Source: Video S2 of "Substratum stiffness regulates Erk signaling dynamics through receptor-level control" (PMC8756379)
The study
The authors culture MCF10A human mammary epithelial cells on fibronectin-coated polyacrylamide gels of different stiffness and ask how stiffness affects signalling through the EGFR/Erk pathway in single living cells.

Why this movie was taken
It follows the response to added growth factor. Cells were kept in growth factor-free medium, then given EGF. They express an Erk kinase translocation reporter (KTR, greyscale, fluorescent): it sits in the nucleus when Erk activity is low and moves to the cytoplasm when Erk activity is high. Nine panels: columns are gel stiffness, 0.1 kPa (soft), 0.9 kPa (intermediate), 4 kPa (stiff); rows are EGF dose, 0.2, 2 and 20 ng/mL. Confocal time-lapse; the printed clock runs from 00:00 to 04:10, read as hours:minutes. The exact clock time of EGF addition is not stated. Scale bar 50 µm.

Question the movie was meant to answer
Does the reporter's distribution between nucleus and cytoplasm change over time after EGF, and does this depend on dose or stiffness?

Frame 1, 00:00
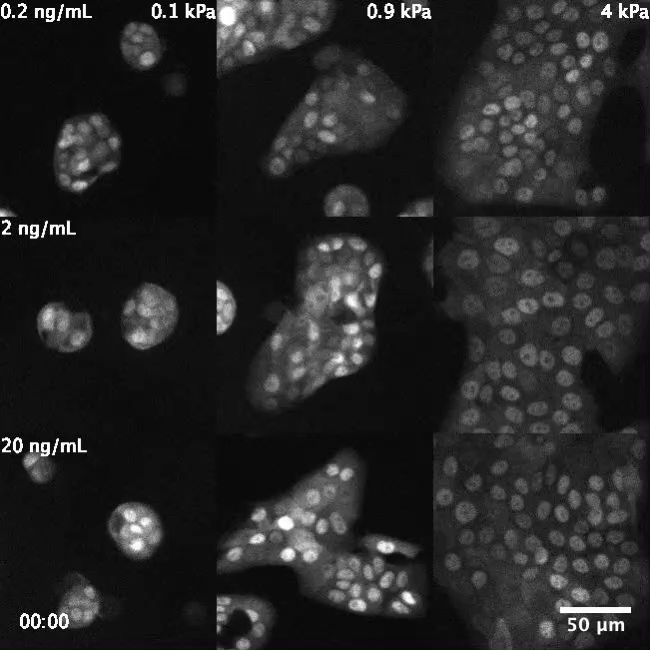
These MCF10A mammary epithelial cells sense EGF through EGFR, which signals via Ras, Raf and Mek to activate Erk. The KTR reads the last step: active Erk phosphorylates it, which weakens its nuclear import and favours export, so the reporter leaves the nucleus within minutes and returns once phosphatases win. The experiment asks whether substrate stiffness, sensed through integrins on fibronectin and actomyosin tension, alters how cells turn an EGF dose into Erk activity.

Without growth factor, Erk activity is low in most cells: in nearly every panel the KTR fills the nuclei, which stand out against dimmer cytoplasm, some with dark spots that are probably nucleoli. A few cells, mainly on 0.9 kPa, show weaker contrast, perhaps from residual Erk activity or from overlapping cells.

Stiffness has already shaped the tissue. On 0.1 kPa, cells hold together in compact, rounded clusters, as expected when cell–cell cohesion outweighs traction on the gel. On 4 kPa they spread as flat sheets with well-separated nuclei, and on 0.9 kPa both spread and compact groups occur. Total brightness varies with reporter level and cluster thickness, so Erk activity must be judged from each cell's nucleus-to-cytoplasm balance.

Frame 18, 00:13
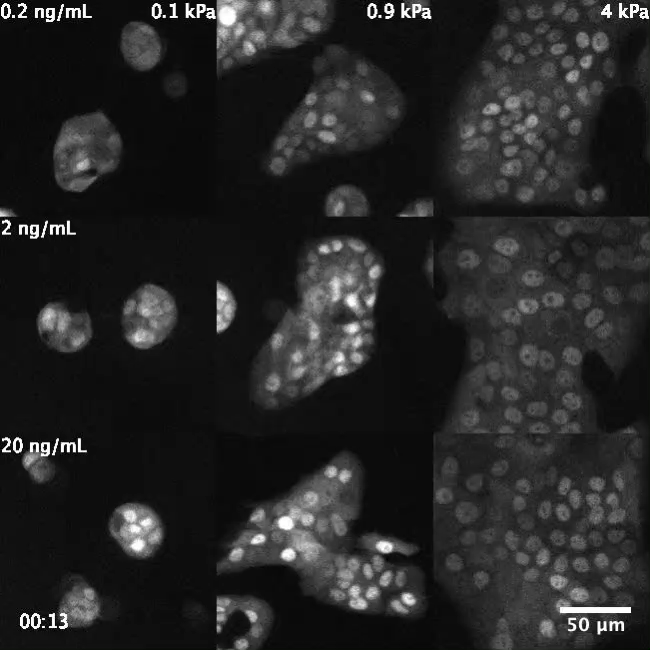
Cells on the softest gel have switched Erk on at the lowest dose. In both 0.2 ng/mL clusters on 0.1 kPa, nuclei stay bright until about 00:05, then fade steadily: each cluster has lost about half of what it will lose by 00:08 to 00:09, and the smaller one is nearly even by 00:13, while a few cells in the larger keep a bright nucleus. Two separate clusters fading over the same minutes point to a shared soluble cue, most likely EGF reaching this well, with Erk-driven KTR export following over several minutes.

The 2 and 20 ng/mL clusters on 0.1 kPa still hold the KTR in their nuclei, as do most cells on 0.9 kPa. Ten- and hundredfold more ligand should not act later, so wells were probably dosed at different times, and this order cannot yet be read as dose or stiffness sensitivity.

On 4 kPa, a minority of cells at 2 and 20 ng/mL, roughly one in five and one in ten, lose nuclear contrast while neighbours do not. This looks like local Erk activation, perhaps spontaneous pulses driven by shed EGFR ligands, as known in MCF10A, rather than a response of the whole sheet.

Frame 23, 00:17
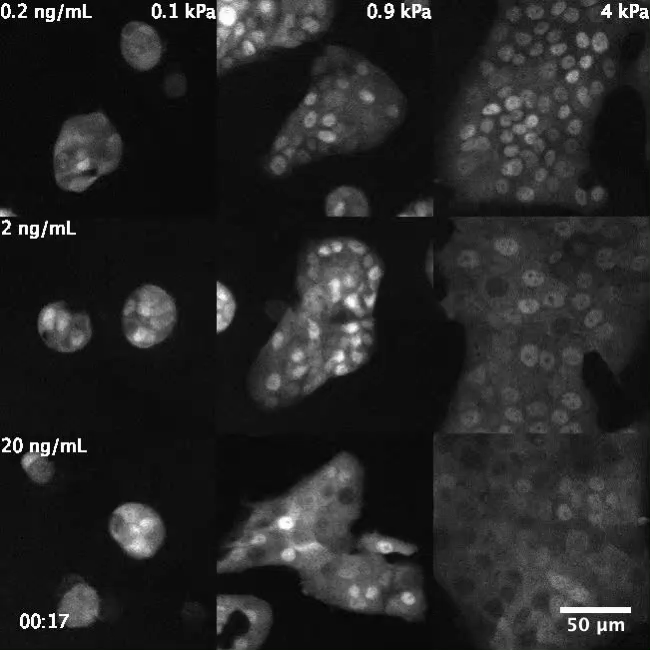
The highest EGF dose is now switching Erk on across all three gels. At 20 ng/mL, nuclei on 4 kPa fade from about 00:14, and by 00:17 many are darker than their cytoplasm, so KTR export has outrun import. On 0.9 kPa most cells follow within a minute or two. On 0.1 kPa the lower cluster evens out, while the larger one only partly loses contrast. This shared timing suggests EGF reached these cells around 00:13.

At 2 ng/mL about half the nuclei on 4 kPa have lost most of their contrast, and the softer gels barely change. At 0.2 ng/mL most nuclei on 0.9 and 4 kPa stay bright. If dosing was simultaneous, the early 0.2 ng/mL response on 0.1 kPa may have preceded EGF, so my attribution to EGF is less secure.

Holdouts at 20 ng/mL include crowded cells on 4 kPa and very bright ones on both gels; on 4 kPa, the brighter a nucleus was at the start, the later it fades. Abundant reporter may take longer to phosphorylate, or tight junctions may delay EGF reaching basolateral EGFR.

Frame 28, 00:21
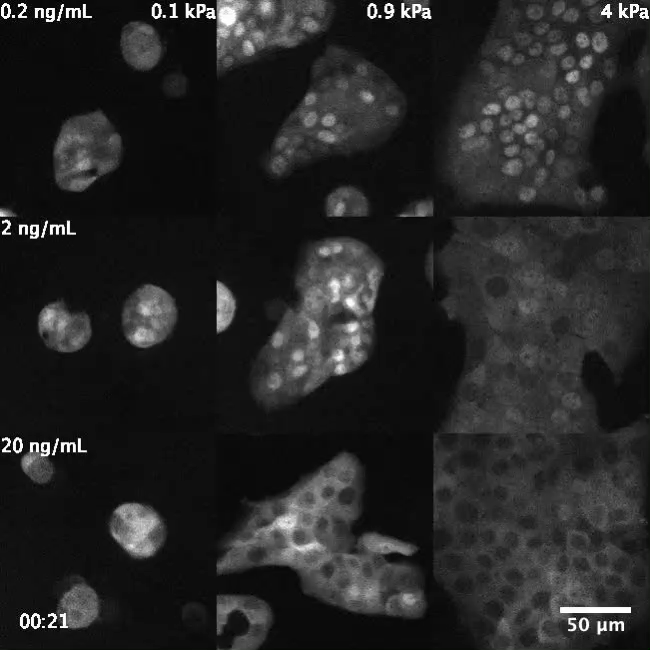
The highest dose has now recruited almost every cell on 0.9 and 4 kPa: at 20 ng/mL nuclei are clearly darker than cytoplasm, so Erk is driving strong, near-synchronous KTR export. The holdouts, both the crowded cells on 4 kPa and the very bright ones on 0.9 kPa, mostly gave way by 00:20, so they were delayed rather than unresponsive. On 0.1 kPa the larger cluster becomes more even, but overlapping cells obscure the balance.

At 2 ng/mL, the rest of the 4 kPa sheet loses nuclear contrast over these four minutes, later and less completely than at 20 ng/mL. On 0.9 kPa the first to fade include cells along the island's rim, while many inner nuclei stay bright; outer cells may have better access to EGF, although a pair of bright rim nuclei also holds out. The 0.1 kPa clusters change little. At 0.2 ng/mL only some cells on 4 kPa fade, mostly near the sheet's margins.

This dose order on 0.9 and 4 kPa fits shared dosing with slower receptor occupancy at lower ligand, weakening my suggestion of staggered wells. The early 0.2 ng/mL response on 0.1 kPa does not fit that order; independent spontaneous pulses would hardly strike two clusters together, so its cause stays open.

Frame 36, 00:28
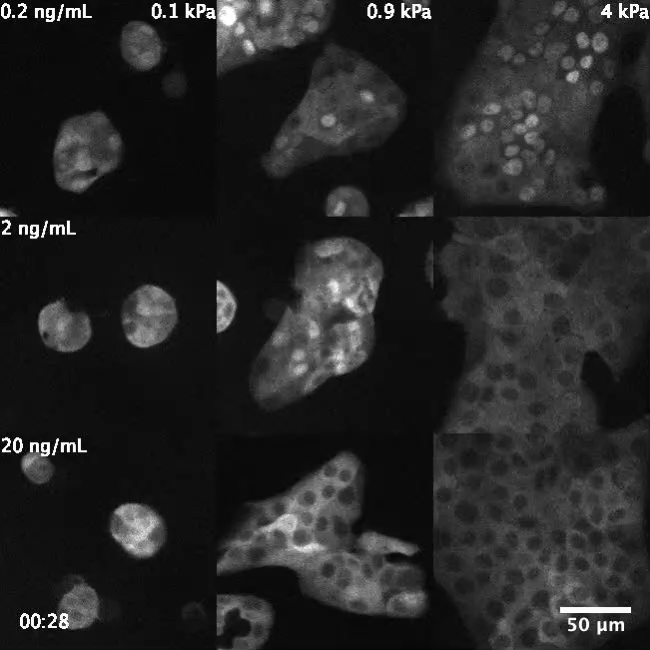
The lower doses are catching up, so less EGF first shows itself as delay. At 2 ng/mL on 4 kPa, nuclei pass from blending with the cytoplasm to clearly darker by about 00:25, and by 00:28 nearly the whole sheet resembles 20 ng/mL, where Erk stays on. Partial receptor occupancy is probably enough, once amplified through Ras, Raf and Mek, to drive near-maximal KTR export, although a saturating reporter could hide remaining differences in Erk activity.

At 0.2 ng/mL the response splits cell by cell. The central island on 0.9 kPa evens out except for two bright nuclei. On 4 kPa fewer than half the nuclei have lost most of their contrast: cells near the lower margin now have dark nuclei, while a crowded inner group and a few very bright cells beside the gap hold out. That suggests differing thresholds between cells, perhaps with poorer EGF access inside the sheet, though holdouts beside open space show that position alone does not decide.

At 2 ng/mL, both 0.1 kPa clusters now lose nuclear contrast, but several inner nuclei on 0.9 kPa stay bright. Compact groups thus lag the flat sheet, so stiffness may act partly through tissue shape.

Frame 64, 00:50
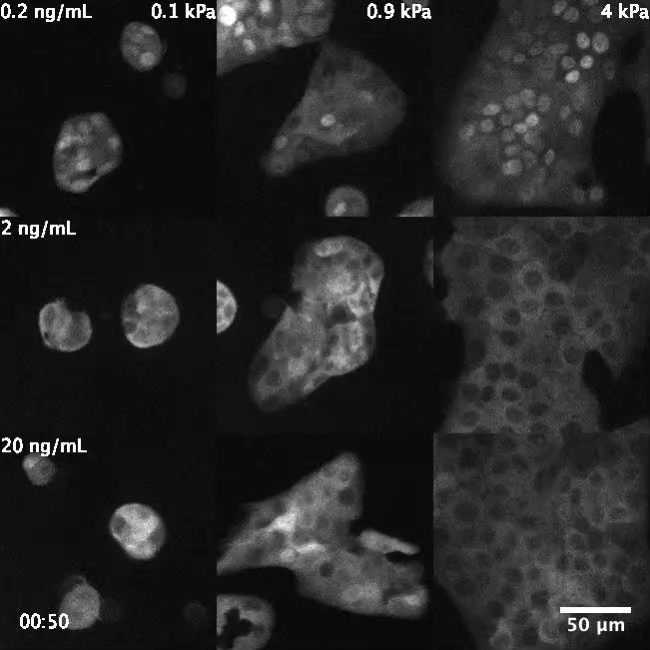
Erk signalling is now adapting where it was strongest, while lower-dose cells are still activating. At 20 ng/mL on 0.9 kPa, nuclei stay dark until about 00:39, then most blend into the cytoplasm by 00:50, so KTR import is regaining ground. On 4 kPa nuclear contrast also weakens, though many nuclei remain dark and defocus may contribute.

At 2 ng/mL the 4 kPa sheet stays on, and most inner holdouts on 0.9 kPa lose their bright nuclei by about 00:43, some becoming darker than their cytoplasm: again delay rather than refusal. Saturating EGF is known to send more EGFR to Cbl-dependent degradation, which, with Erk feedback on SOS and Raf and induced phosphatases, could explain why the strongest response fades first.

On 0.1 kPa, dark nuclei persist at 20 ng/mL and emerge at 2 ng/mL. At 0.2 ng/mL several nuclei there re-brighten, fitting a transient early pulse, while the crowded group on 4 kPa still holds out.

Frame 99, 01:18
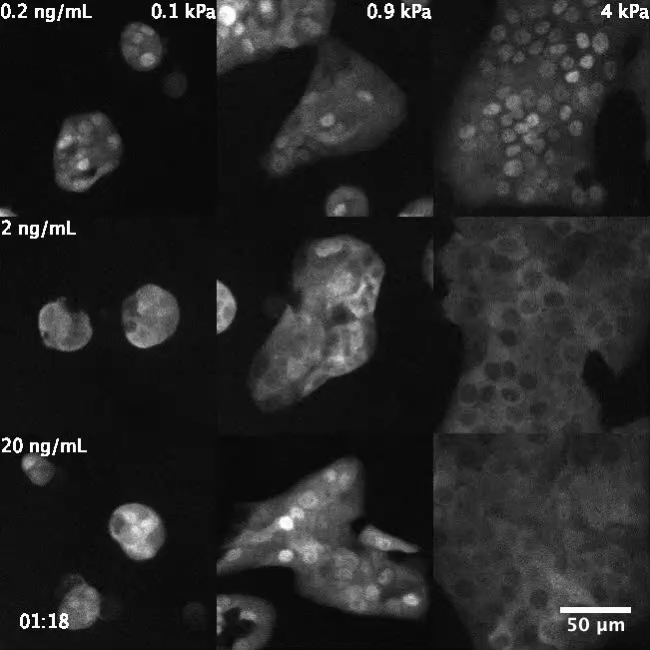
Erk is now switching off at the extremes of dose, while 2 ng/mL holds it on longest. At 20 ng/mL on 0.9 kPa, scattered nuclei rise above their cytoplasm from about 01:00 and many stand out by 01:18, so KTR import now clearly exceeds export. This return takes tens of minutes and proceeds cell by cell, unlike the near-synchronous activation. That pace suits receptor loss and newly made phosphatases such as DUSPs, whose levels probably differ between cells.

On 4 kPa at the same dose, nuclei mostly just blend into the cytoplasm and a few stay dark. Shutdown there is less complete, perhaps a stiffness effect, though defocus could also flatten contrast. At 2 ng/mL on 4 kPa, many nuclei remain dark, with weakening mainly in the upper sheet.

At 0.2 ng/mL on 4 kPa, nuclei brighten across most of the sheet, including near its lower margin, but cells along the open flank opposite the gap stay even. Heavy receptor degradation is unlikely at so little ligand; EGF depletion or pathway feedback fits better. In the 0.1 kPa clusters, nuclei sharpen further at 0.2 ng/mL, but the higher doses remain mixed.

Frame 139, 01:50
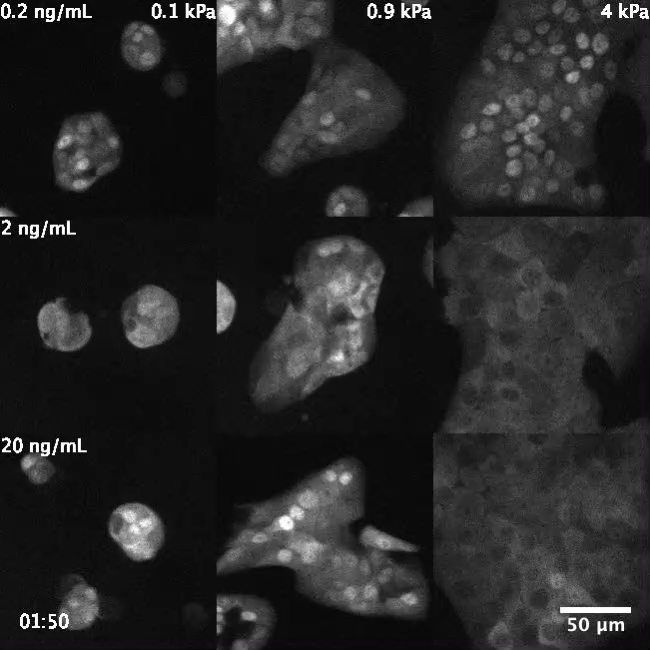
Erk activity is now falling at 2 ng/mL as well, so the longer plateau there was a delay in adaptation rather than an escape from it. On 4 kPa, the dark nuclei fade gradually into their cytoplasm, leaving only scattered dark ones by 01:50, much like the 20 ng/mL sheet. An even KTR suggests intermediate Erk activity rather than full shutdown, although weak contrast in these sheets limits that reading.

At 20 ng/mL the softer gels go further: nuclei sharpen in the larger 0.1 kPa cluster, and more stand out on 0.9 kPa, where import already exceeded export. Stiffness may therefore prolong signalling, but not alone, since 4 kPa cells at 0.2 ng/mL keep bright nuclei. Stronger integrin–FAK/Src input could sustain Ras–Erk signalling while ligand remains; this is a guess, and cell crowding also differs.

At 2 ng/mL, the 0.1 kPa clusters are still largely even and the 0.9 kPa island is mixed, so softness does not guarantee fast shutdown. Recovery can also reverse: in the smaller 0.2 ng/mL cluster on 0.1 kPa, the brightest nucleus dims partly again, while other nuclei there keep theirs. A weak second Erk rise in that cell could explain this, as could movement out of focus.

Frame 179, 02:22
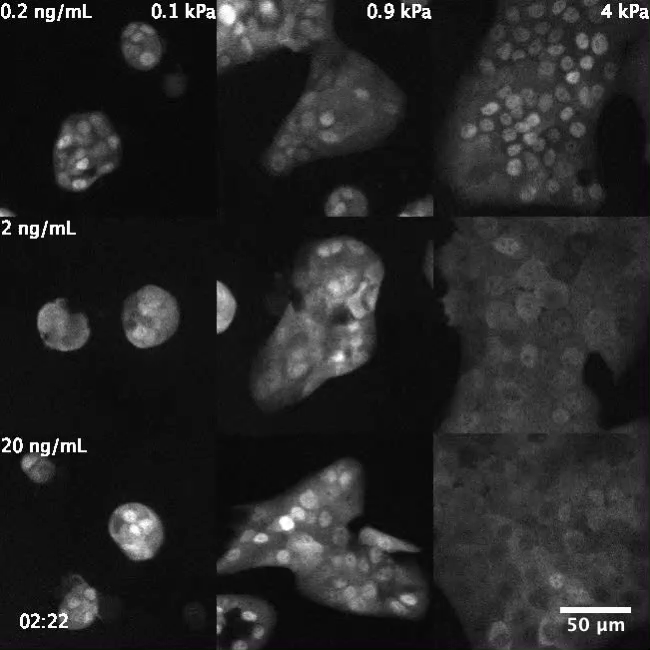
Erk is now switching off on the stiff gel at 2 ng/mL: on 4 kPa the first nuclei rise above their cytoplasm from about 01:55, while others are still dark, and by 02:22 most dark nuclei have blended in and many stand modestly bright, so KTR import has overtaken export. The crossing is gradual and differs between neighbours, as expected if receptor loss, feedback or ligand depletion proceeds at its own pace in each cell. Stiffness therefore delays shutdown at most; it does not prevent it.

At 20 ng/mL on 4 kPa, a few nuclei brighten faintly but most stay even or slightly dark. On that gel the highest dose now outlasts 2 ng/mL, the reverse of the order at 01:18; probably more ligand remains to occupy surviving receptors.

On 0.9 kPa, nuclei also emerge from previously even regions, at 20 ng/mL beside the island's notch and at 0.2 ng/mL toward its narrow tip. At 2 ng/mL on 0.1 kPa the two clusters part ways: nuclei in the larger one rise clearly above their cytoplasm, while the smaller stays even. Clusters on the same gel at the same dose thus recover differently, so stiffness and dose together still do not set the order.

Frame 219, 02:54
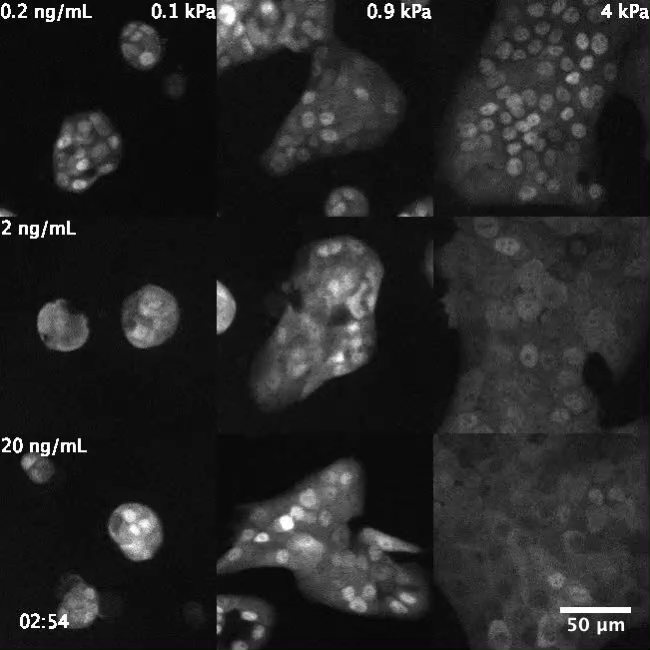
Erk shutdown has slowed to a patchwork, with individual cells leaving the active state while most keep the level they had reached. The clearest change is on 0.9 kPa: at 0.2 ng/mL, two nuclei along the island's inner edge rise out of an even background by about 02:38 and stay bright beside earlier ones, and at 20 ng/mL three nuclei near the lower lobe's rim stand out sharply by about 02:46. Such cell-sized steps suggest that each cell's receptors, feedback and phosphatases set its own timing. At 0.2 ng/mL on 4 kPa, nuclei along the open flank, even until now, also begin to emerge.

At 20 ng/mL on 4 kPa, a neighbouring pair of nuclei now rises clearly above the cytoplasm while most stay even, so this sheet still lags. At 2 ng/mL on 4 kPa, the modest nuclear excess is largely unchanged, suggesting import and export are near balance at low but not fully basal Erk activity.

Recovery is not one-way: at 20 ng/mL, a few nuclei in the middle of the lower lobe on 0.9 kPa and the lower 0.1 kPa cluster lose contrast. Renewed Erk pulses could explain this, as could movement out of focus. At 2 ng/mL on 0.1 kPa, the larger cluster keeps its bright nuclei and the smaller remains even.

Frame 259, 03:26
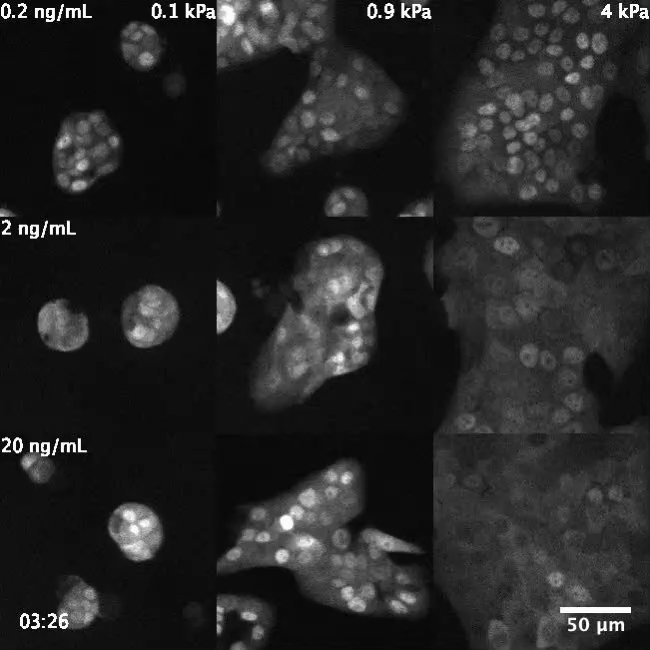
Erk shutdown has picked up again, most clearly on 0.9 kPa. At 0.2 ng/mL, nuclei rise out of the even background in the island's neck, its broad end and toward its narrow tip, so KTR import now exceeds export in most of its visible cells. At 20 ng/mL, tip nuclei sharpen, and beside the notch a nucleus with a dark, probably nucleolar, spot emerges by about 03:10 and persists. Of the lower-lobe nuclei that had lost contrast, some regain definition while others stay nearly even, so the reversal is only partly undone: either Erk pulses of differing length or focus changes.

At 2 ng/mL on 4 kPa, the near-balance I described was not stable, since several more nuclei rise modestly above their cytoplasm, including a cluster beside the gap in the sheet. At 20 ng/mL the sheet still lags, consistent with remaining ligand sustaining Erk, though a further isolated nucleus emerges faintly.

The 0.1 kPa clusters largely keep their states. At 2 ng/mL, the larger has nearly its starting nuclear contrast back and the smaller is still even. Recovery order thus still follows neither dose nor stiffness alone.

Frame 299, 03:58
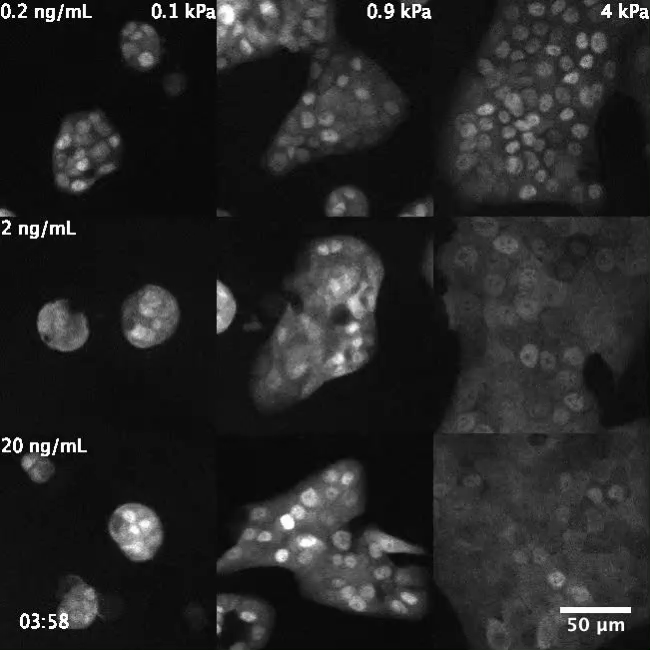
The stiff sheet at the highest dose, the slowest to recover, is now letting Erk fall in more of its cells. At 20 ng/mL on 4 kPa, the neighbouring pair that had already risen stands out more clearly, and another pair nearer the middle of the sheet emerges from the even background. KTR import is thus gaining on export a few cells at a time, as expected if feedback and receptor loss gradually overcome ligand that probably remains. Most nuclei there still blend in.

At 2 ng/mL on 4 kPa, recovery has become two-way: several nuclei in the upper sheet gain definition, while some near the lower margin lose contrast. Low, fluctuating Erk activity could produce this, though small focus shifts could too in such a dim sheet.

On 0.9 kPa at 20 ng/mL, cells also change in both directions. In the lower lobe, two nuclei that had lost contrast rise well above their cytoplasm while a neighbour blends in, and at the island's tapered end one nucleus fades. On 0.1 kPa the clusters are steady, with the larger 2 ng/mL cluster recovered and the smaller even. Individual cells, rather than whole tissues, now account for most of the change.

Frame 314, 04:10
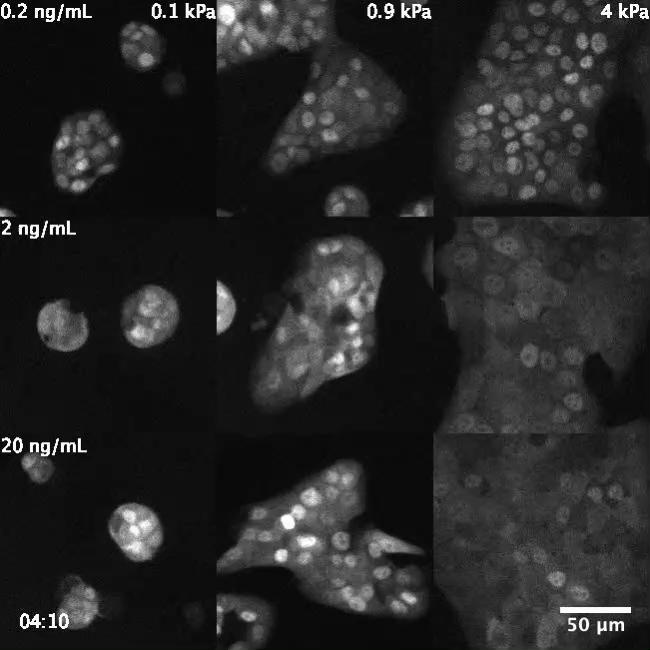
Erk activity is low in much of the tissue but still fluctuates in individual cells. At 20 ng/mL on 0.9 kPa, two neighbouring nuclei near the island's tapered end dim from about 04:00 to 04:10, the brighter one losing roughly half its excess over the cytoplasm; both remain visible. The nucleus at the tip beside them had already faded, while nuclei farther into the island hold steady or gain, so a change of focus across the whole field is unlikely. A partial rise in Erk shared by neighbours would suggest a short-range cue, perhaps shed EGFR ligand, but local movement of this thin end could also lower contrast, and the movie stops before showing whether it lasts.

Elsewhere, recovery barely moves. At 0.2 ng/mL on 4 kPa, a few nuclei near the lower margin sharpen; at 20 ng/mL the nuclei already risen persist, though most still blend in. In the 2 ng/mL island on 0.9 kPa, little changes.

The 0.1 kPa clusters are steady: at 2 ng/mL the larger keeps bright nuclei and the smaller stays even. The movie thus ends with adaptation incomplete: lower dose clearly delayed activation, but no simple stiffness order governs shutdown.

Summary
MCF10A cells read EGF through EGFR, and Ras, Raf and Mek carry the signal to Erk, which drives the KTR out of the nucleus. At 00:00 most nuclei hold the KTR, so Erk is low. At 20 ng/mL, cells on 0.9 and 4 kPa activate almost together: half the nuclei have lost half their contrast by 00:15 to 00:16, and nuclei are dark by 00:21. At 2 ng/mL this takes until about 00:17 on 4 kPa but 00:27 on 0.9 kPa, where inner cells lag to about 00:43. At 0.2 ng/mL it takes until about 00:33 on both gels, and only a little over half the nuclei respond that far by 00:50.

Shutdown takes tens of minutes to hours and proceeds cell by cell, as expected from feedback, receptor loss or ligand depletion, none of which is visible here. Nuclei refill by 01:18 at 0.2 ng/mL on most of the 4 kPa sheet, from about 01:00 at 20 ng/mL on 0.9 kPa, and from about 01:55 at 2 ng/mL on 4 kPa. At 20 ng/mL on 4 kPa, most nuclei still blend with the cytoplasm at 04:10. Among the softest clusters, those at 0.2 ng/mL lose contrast early and recover; at 2 ng/mL the larger cluster recovers between about 01:50 and 02:40, whereas the smaller stays even.

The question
The movie answers partly. Change over time is clear: nuclei are bright at 00:00, dark at 00:21 at 20 ng/mL on 0.9 and 4 kPa, and many are bright again at 02:54 and 04:10. Dose dependence is clear on those two gels: less EGF gives later and less complete export, best seen by comparing rows at 00:21. On 4 kPa the highest dose also gives the longest response (compare rows at 02:22 and 04:10).

Stiffness dependence is only suggested. At 2 ng/mL the 4 kPa sheet activates about ten minutes before the 0.9 kPa island, and at 20 ng/mL it stays active longer, but activation timing on these two gels is nearly equal at 20 and 0.2 ng/mL. Few fields, overlapping cells on 0.1 kPa, crowding differences and unknown addition time prevent a firm conclusion.

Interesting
1. Some cells resist activation longer than their neighbours. On 4 kPa, nuclei that start brighter fade later at 20 ng/mL and, more weakly, at 0.2 ng/mL, though not at 2 ng/mL. Depth inside the tissue predicts delay only weakly: a crowded inner group holds out at 0.2 ng/mL, but so do bright cells beside the gap. Abundant reporter may be slow to phosphorylate, or crowding may limit EGF access or receptor number. Sure of the delay, unsure of the cause. Test with fluorescent EGF, EGFR staining and cells sorted for reporter level.

2. Both 0.1 kPa clusters at 0.2 ng/mL lose nuclear KTR over the same minutes, about 00:05 to 00:13, before the highest dose acts elsewhere. Clusters on 0.1 kPa in another movie of this study show no comparable drop over six hours, which makes a spontaneous pulse less likely. A different dosing time, a medium disturbance or shed ligand remain possible. The event is clear; its cause is not. Test with logged additions, mock additions and metalloprotease or EGFR inhibitors.

3. Recovery can reverse in single cells. At 20 ng/mL on 0.9 kPa, a few lower-lobe nuclei lose contrast around 02:54 and some later regain it, and two neighbours at the tapered end dim together from about 04:00 to 04:10. These may be local Erk pulses carried by shed ligand; low confidence, because focus and cell movement are not controlled. Test with z-stacks, a nuclear marker and sheddase inhibition.

